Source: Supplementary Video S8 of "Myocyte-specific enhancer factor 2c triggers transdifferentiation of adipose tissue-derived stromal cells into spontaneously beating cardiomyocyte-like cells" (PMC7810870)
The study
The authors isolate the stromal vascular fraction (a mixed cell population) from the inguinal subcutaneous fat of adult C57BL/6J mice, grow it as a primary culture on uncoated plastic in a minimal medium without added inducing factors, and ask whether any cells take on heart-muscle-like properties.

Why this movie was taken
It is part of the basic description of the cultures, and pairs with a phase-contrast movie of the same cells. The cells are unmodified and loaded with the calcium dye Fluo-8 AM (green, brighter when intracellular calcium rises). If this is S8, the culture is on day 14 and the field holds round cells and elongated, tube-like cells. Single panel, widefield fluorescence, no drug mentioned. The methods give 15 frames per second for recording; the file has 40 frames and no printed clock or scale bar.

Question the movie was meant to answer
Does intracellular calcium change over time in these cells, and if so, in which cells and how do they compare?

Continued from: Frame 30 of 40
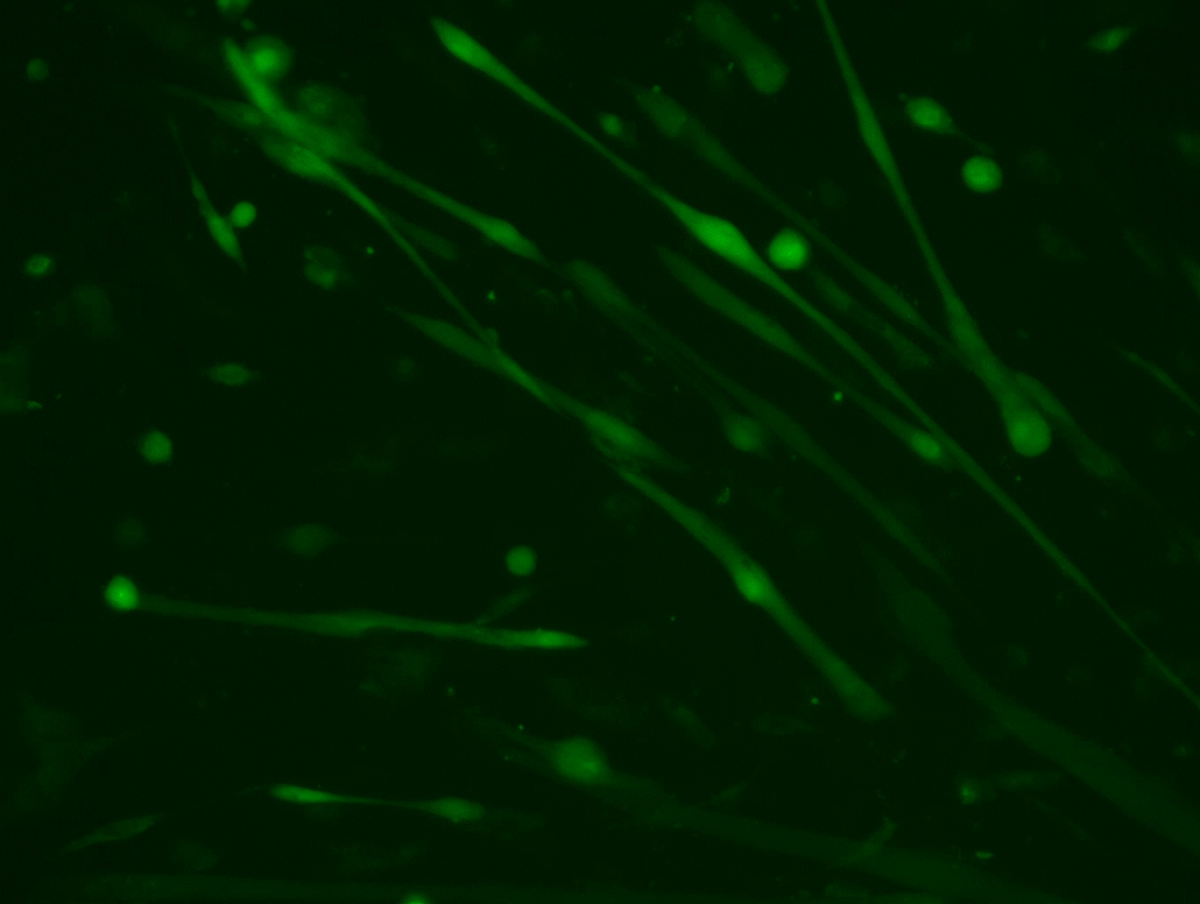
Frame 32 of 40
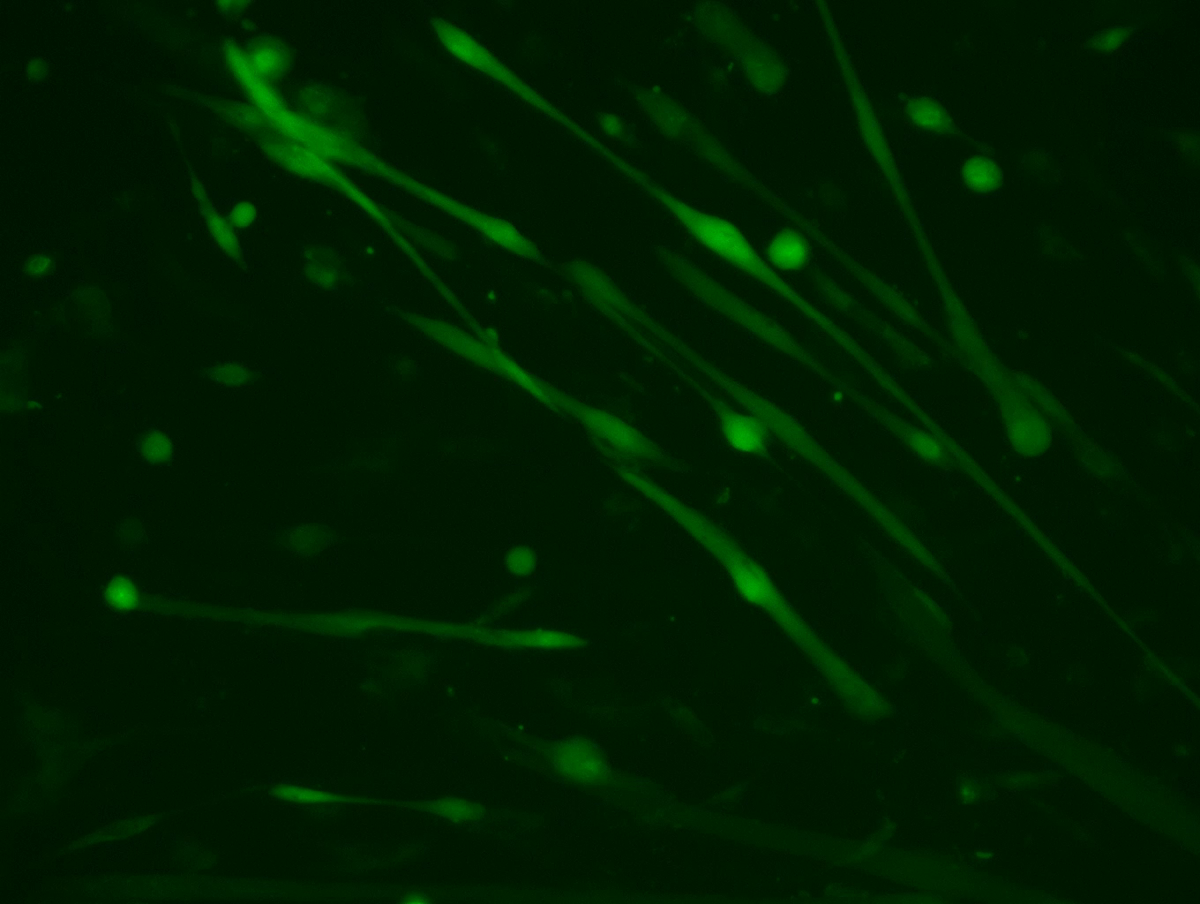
The broad mid-culture tube and the slim round-ended cell against it end a long rest: both go from faint to raised calcium together within one frame, then climb further in the next. Their last transient began fourteen frames ago, about 930 ms at 15 frames per second, and gained its last large step eleven frames ago. Repeated joint onsets, now including this one after a long pause, strengthen the case for coupling between these two.

The tube running out of the crowded cluster dims first, then fires one frame after the broad tube, the same order as near the start. Each transient of the broad tube has begun with or one frame before a cluster-tube firing, but not the reverse. Conduction may therefore be largely one-way, rather than simply unreliable as I suggested, although the cluster tube's short cycle makes three such matches unremarkable.

The coupled chain fires a sixth time alongside the cluster tube, again after five frames, and the plump cell under its crossing cell begins to fire in the same frame, sixteen frames after its last onset. The bulb-ended tube keeps clearing calcium, and the round cells show no firing.

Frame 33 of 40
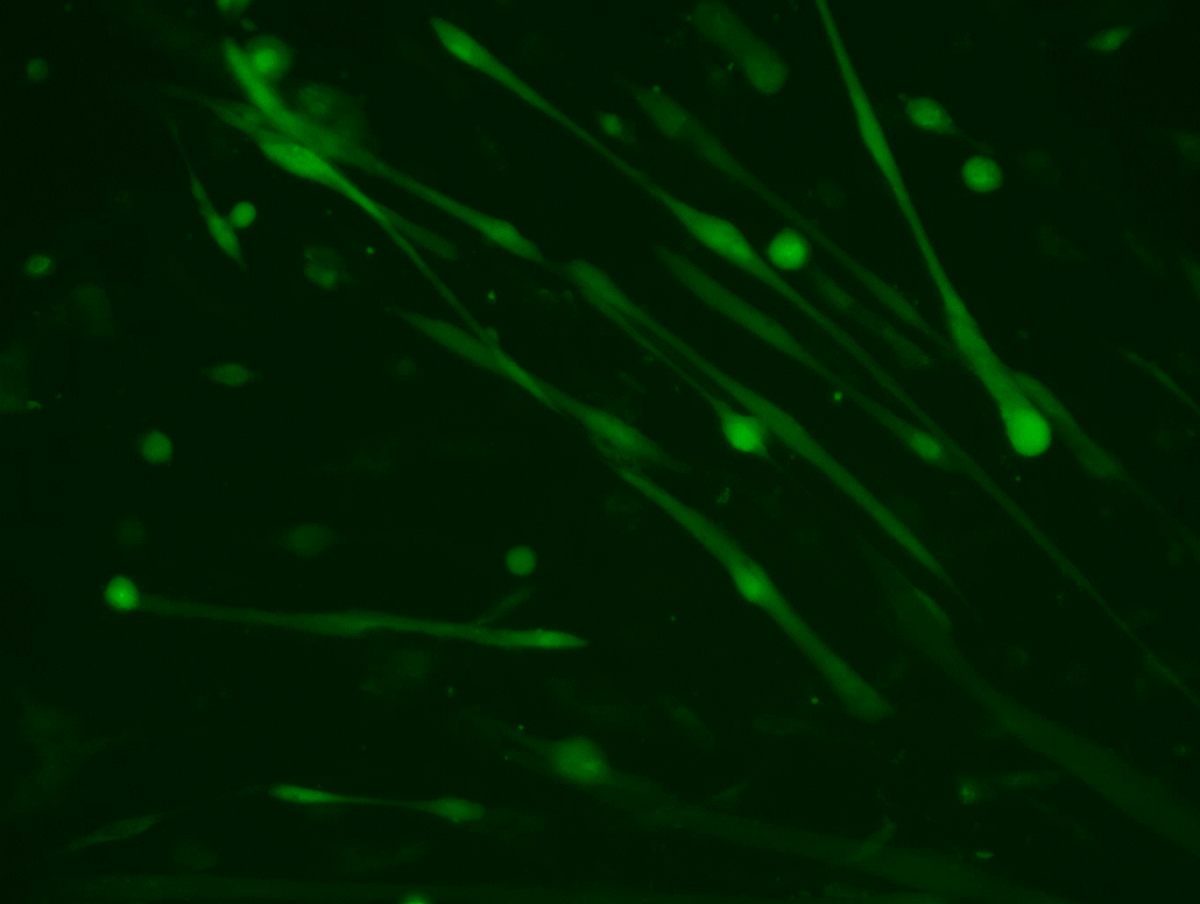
The long tube ending in a bulb fires again from near its resting level: shaft, wide body and bulb gain calcium together within one frame, still with no visible front. Its last firing was six frames ago, about 400 ms at 15 frames per second, after intervals of four, two, nine and eight, so its pacing stays irregular. It now fires one frame after the chain rather than with it, which supports reading their earlier match as coincidence. The slender cell against the bulb brightens in the same frame, far end included, which again favours local coupling.

The plump cell in the cluster climbs further while the chain's crossing cell above it dims, so the two fired close together but run separate time courses. The cluster tube dims sharply one frame after firing, while the broad tube end to end with it stays raised, so these two differ in clearance even if linked.

The long thin mid-culture cell clears calcium quickly, its far tail losing about 40% of its signal and its thick body about 25%. A thin process has more membrane per volume for extrusion. A nucleus could also keep the body bright, since nuclear calcium decays more slowly than cytosolic calcium in stem-cell-derived heart cells (PMC6466844). The round cells show no firing.

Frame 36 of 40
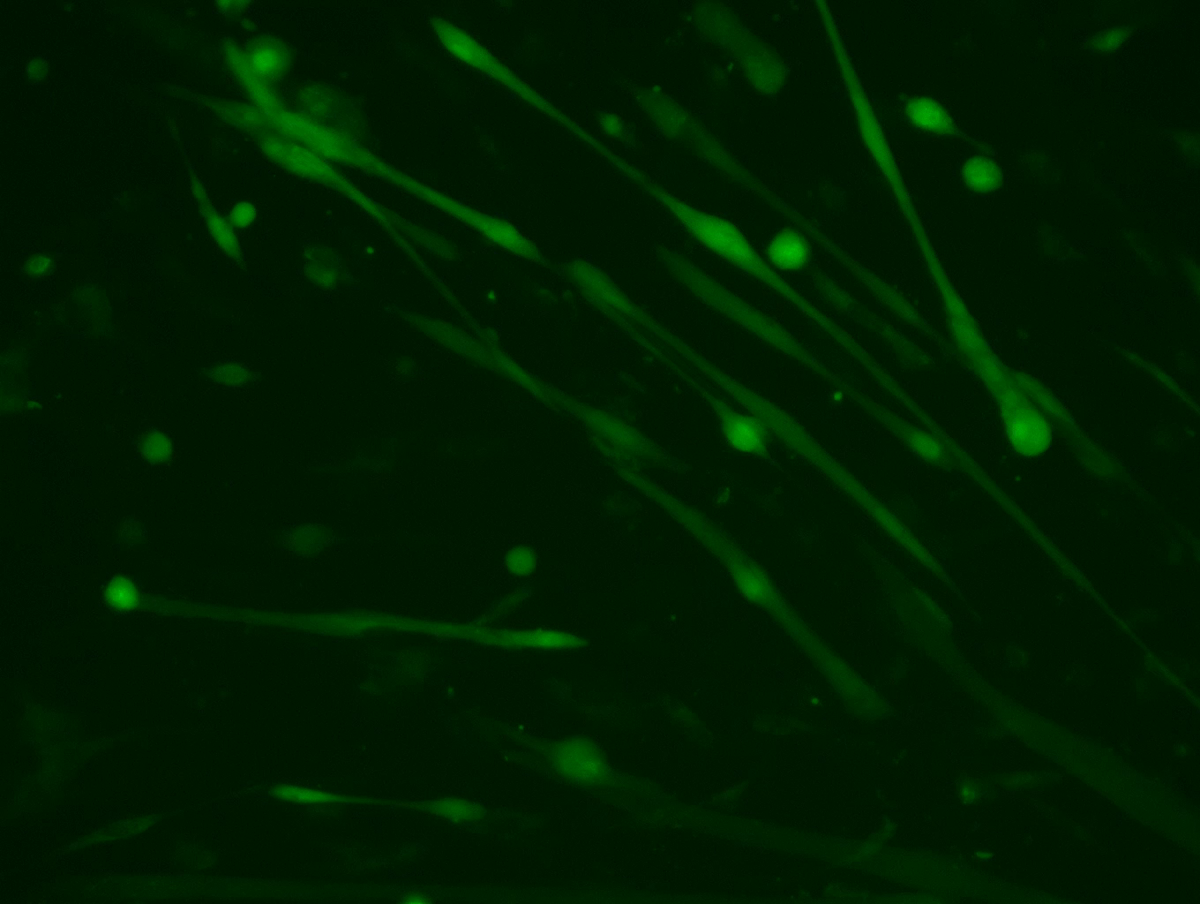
The tube running out of the crowded cluster clears its calcium over two frames, then fires along its whole length within one. It last fired four frames ago, about 270 ms at 15 frames per second. Neither the coupled chain nor the broad mid-culture tube fires with it: the chain keeps losing calcium from its spindles and wide end tube, and the broad tube stays raised, then starts to fall. The cluster tube therefore paces itself. The broad tube's silence fits one-way conduction, but also no coupling at all.

The tailed, rounded cell, which had faded to its lowest level, begins to fire: it gains calcium over two successive frames, out into its short tail, rising by about three fifths. Its rise is slower than in the tubes, which may mean slower release or several firings adding up. The other round cells remain steady.

The long thin mid-culture cell, nearly cleared at its far tail, fires on its own two frames earlier, body and tail together, about five frames after its last onset. The bulb-ended tube is now clearing.

The cluster tube's far end stays in place as its calcium rises, so any shortening is too small or too late to see here, perhaps because contractile filaments are sparse or the cell is anchored to the plastic.

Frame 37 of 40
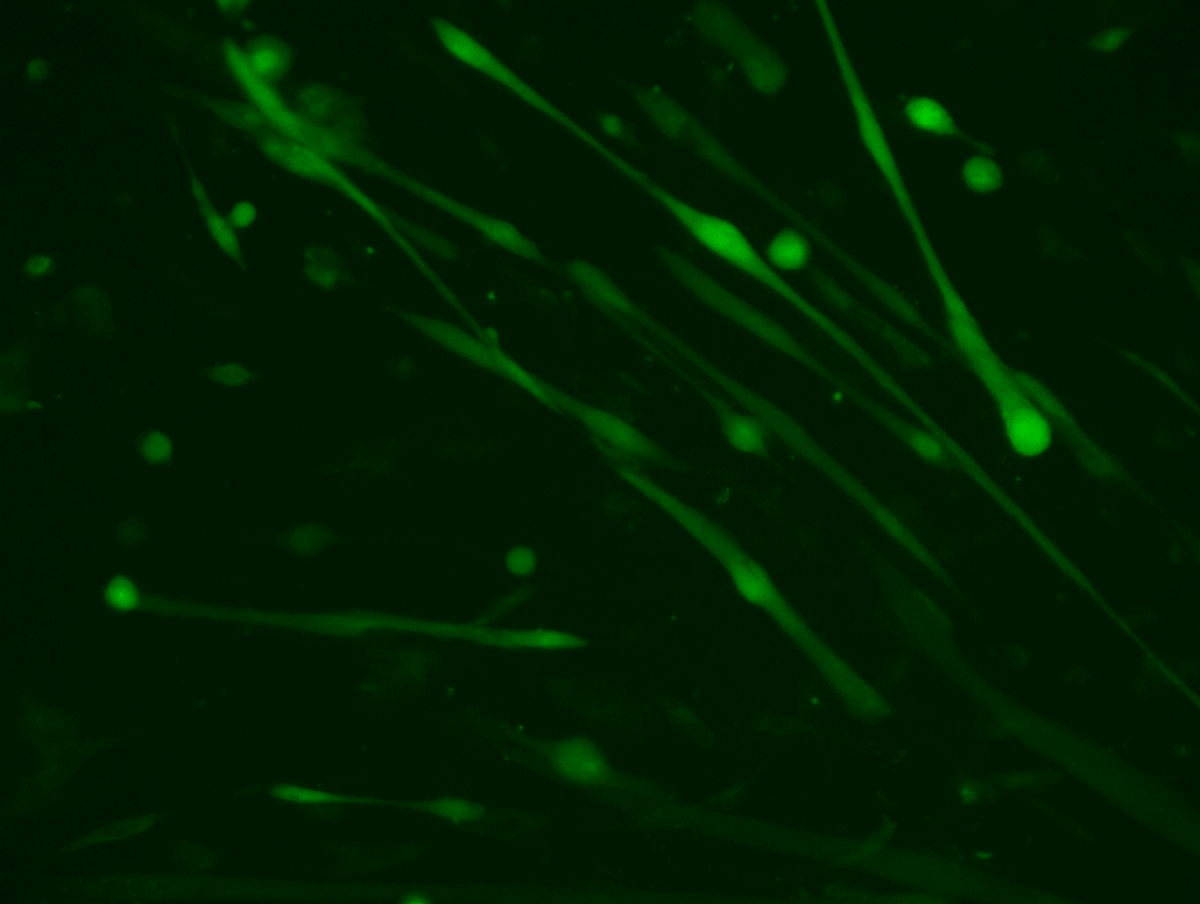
The coupled chain fires a seventh time: its thin crossing cell, the spindles and the wide end tube gain calcium together within one frame. The last three intervals have all been five frames, about 330 ms at 15 frames per second, so the chain has probably settled near three cycles per second, contrary to the irregular pacing I favoured at frame 27.

The tube running out of the crowded cluster is already clearing calcium, one frame after firing. All seven chain onsets have now coincided with its firing or followed within a frame. The tube fires often enough that any one match is likely by chance, but seven of seven would be unusual, so delayed, intermittent conduction from tube to chain is again a serious possibility.

The bulb-ended tube refires along its whole length after four frames, and the long thin mid-culture cell after about three. Both were still partly raised, so refiring does not need full clearance. The tailed, rounded cell climbs for a third frame and now holds about twice the signal it had at rest. The broad mid-culture tube and its slim neighbour dim together, and the other round cells remain steady.

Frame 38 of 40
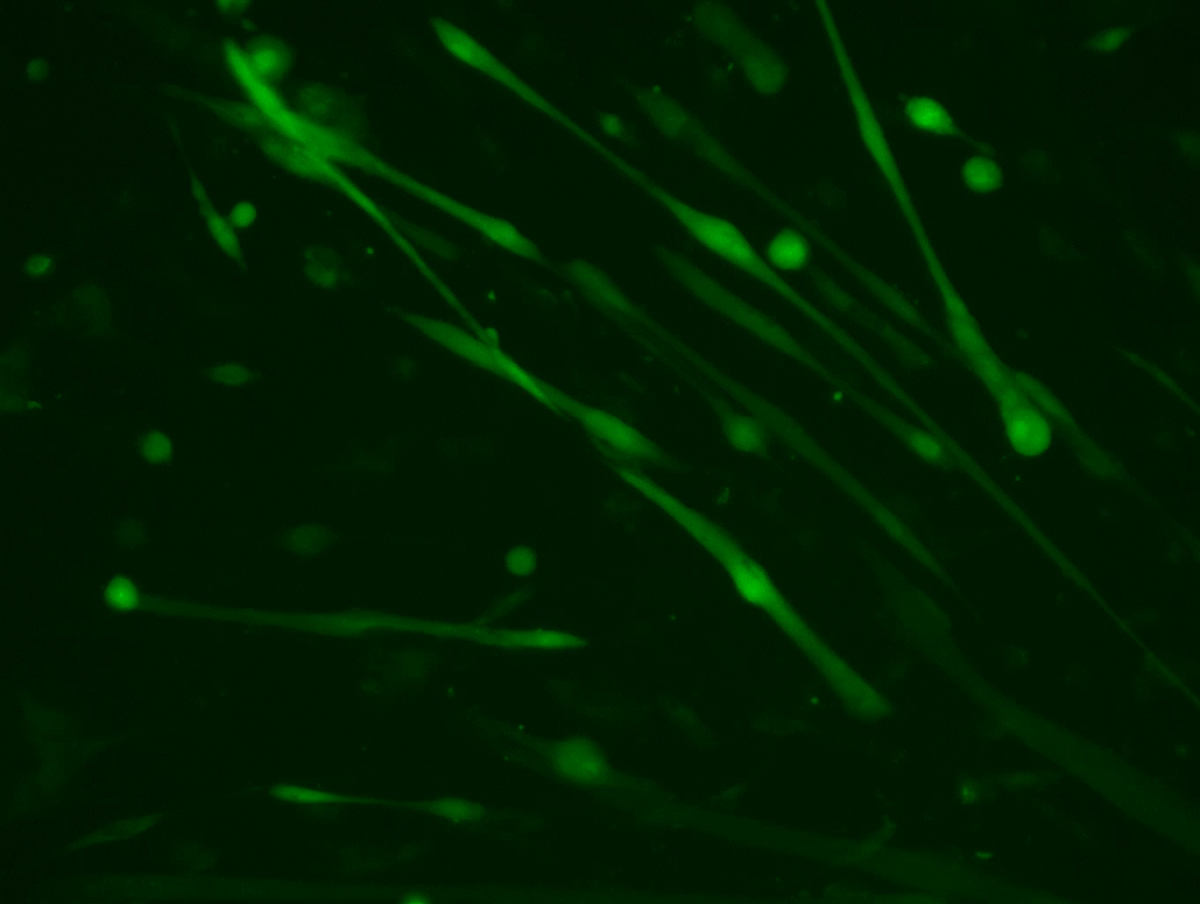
The coupled chain is still releasing calcium in this frame: its spindles and wide end tube climb further, so this onset, like an earlier one, spans about two frames. The tube running out of the crowded cluster, which had dimmed, fires again along its length only two frames after its last rise. Its previous two-frame cycle also had a chain onset in the middle, with the tube refiring one frame after the chain, so the chain may sometimes trigger this tube early, the reverse of the tube-to-chain order I considered at frame 37. Two cases cannot exclude chance.

The bulb-ended tube and the long thin mid-culture cell are both losing calcium one frame after firing, the thin cell more at its far tail than in its body. Such quick early decay suggests strong SERCA or exchanger activity, perhaps helped by small releases from stores that had not fully refilled. The broad mid-culture tube and its slim neighbour keep dimming together. The tailed, rounded cell slips back slightly but stays raised, and the other round cells remain steady.

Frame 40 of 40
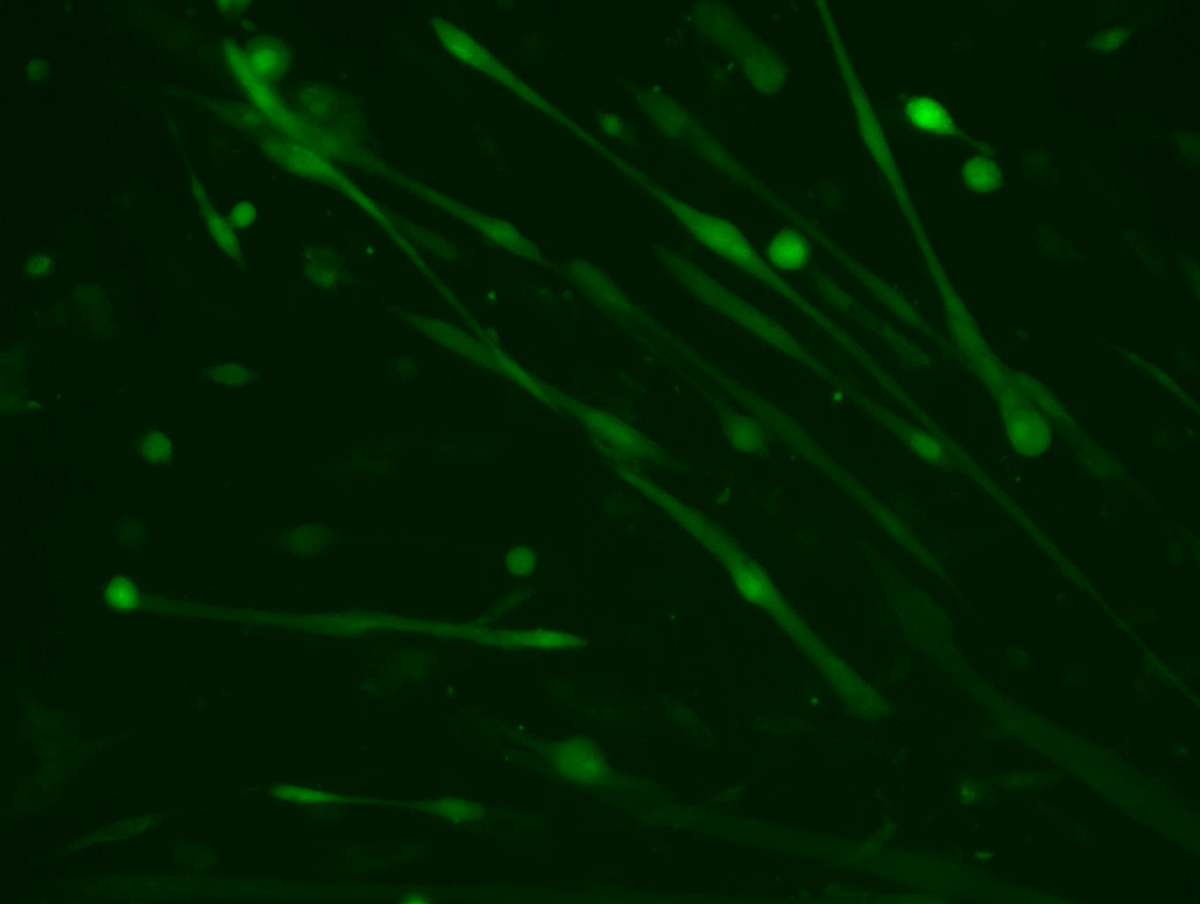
The culture ends with the tubes clearing calcium together while the tailed, rounded cell fires. That cell holds steady for one frame, then gains more than a third of its signal in the next, along its tail as well, and ends at its brightest. It had climbed only a few frames before, so its second rise starts from an incomplete recovery. Neighbouring round cells do not change, so flicker cannot explain it.

The tube running out of the crowded cluster falls along its whole length over both frames, so its two-frame cycle again stops after one repeat. The coupled chain's thin crossing cell, spindles and wide end tube also fade together, a joint decay that again fits linked cells. The bulb-ended tube dims too, as does the long thin cell along body and tail.

Within under three seconds at 15 frames per second, calcium cycled repeatedly in several elongated cells and in one rounded cell, but not in the other round ones. The chain gives the best evidence for coupling, while the others mostly keep their own rhythms. Spontaneous transients fit heart-like cells, but skeletal myotubes can also show them (PMC5760720), so identity needs markers, electrophysiology or drug tests.

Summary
Elongated cells and one rounded cell from mouse fat cycle calcium without any described stimulus, several with their own rhythm. In the tubes, cytosolic calcium usually rises along the whole cell within one or two frames, about 70–130 ms if the file keeps 15 frames per second, then falls over several. No front is visible, which suits membrane depolarisation triggering store release, with SERCA and sodium-calcium exchange probably clearing it.

A chain of touching cells was fading together at the start, then fired jointly seven times, near frames 6, 13, 18, 22, 27, 32 and 37, with the last three intervals at five frames. The cluster tube fired about twelve times, every two to four frames. The bulb-ended tube was irregular, firing near frames 4, 8, 10, 19, 27, 33 and 37. The broad mid-culture tube and its slim neighbour began transients only near frames 2, 17 and 31, each climbing for several frames. A plump cell in the cluster rose near frames 6, 16 and 32, and an isolated tube with a rounded end only once, at 16–17. The tubes cleared together near frames 23–25 and 39–40, probably by coincidence of independent rhythms.

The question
Yes: intracellular calcium changes over time, in many elongated cells and in one rounded cell with a short tail. That cell rises near frames 2, 4, 10, 15, 35–37 and 40, and its signal varies more than threefold. The other clear round cells stay within about 2%, which argues against bleaching or lamp changes; some tubes are equally flat. Frames 1, 11, 20 and 32 show different tubes raised at different moments, and frames 5–6 and 36–37 catch joint chain onsets.

Order and relative rate can be compared; calcium amounts cannot, because Fluo-8 is single-wavelength. Absolute times are uncertain. In the paired phase-contrast movie of this same field, which supports this being the day-14 recording, the cluster tube twitches about every 15 frames, against about 3 here. If the beat was the same, the two files differ in frame rate, so the true intervals here could be four to five times longer. The phase-contrast movie also shows several of these tubes contracting, but the calcium movie alone shows no clear shortening. Cardiac identity is not shown: earlier mouse fat cultures contained round and tube-shaped cells with mixed cardiac and skeletal markers (PMC4206990).

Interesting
1. All seven chain onsets fall in the same frame as a cluster-tube firing or one frame later, although the tube also fires without the chain. Sliding one record against the other gives seven matches only at the true alignment, about a 3% chance. In the phase-contrast movie the chain's four clear twitches also start within about two frames of a cluster-tube twitch, though one tube can simply pull another. Intermittent conduction from tube to chain is plausible, with moderate confidence; a gap-junction blocker such as carbenoxolone and paired patch clamp would test it.

2. The chain cells rise together but do not clear at the same rate: the first spindle loses about half of its rise in the frame after the peak, the wide end tube about a third. That suits several coupled cells better than one branched cell. Membrane and nuclear staining with dye transfer would test it.

3. The tailed, rounded cell fires in bursts, then fades over nearly twenty frames, then fires again. It could be an immature muscle-like cell, while its steady neighbours may be other stromal cells or quiet between firings. Some of its rises share a frame with the bulb-ended tube (4, 10, 37), but it fades through others (8, 19, 27), so steady coupling is unlikely. Longer recordings with ryanodine or L-type channel blockers, then marker staining of the same cells, would test it.

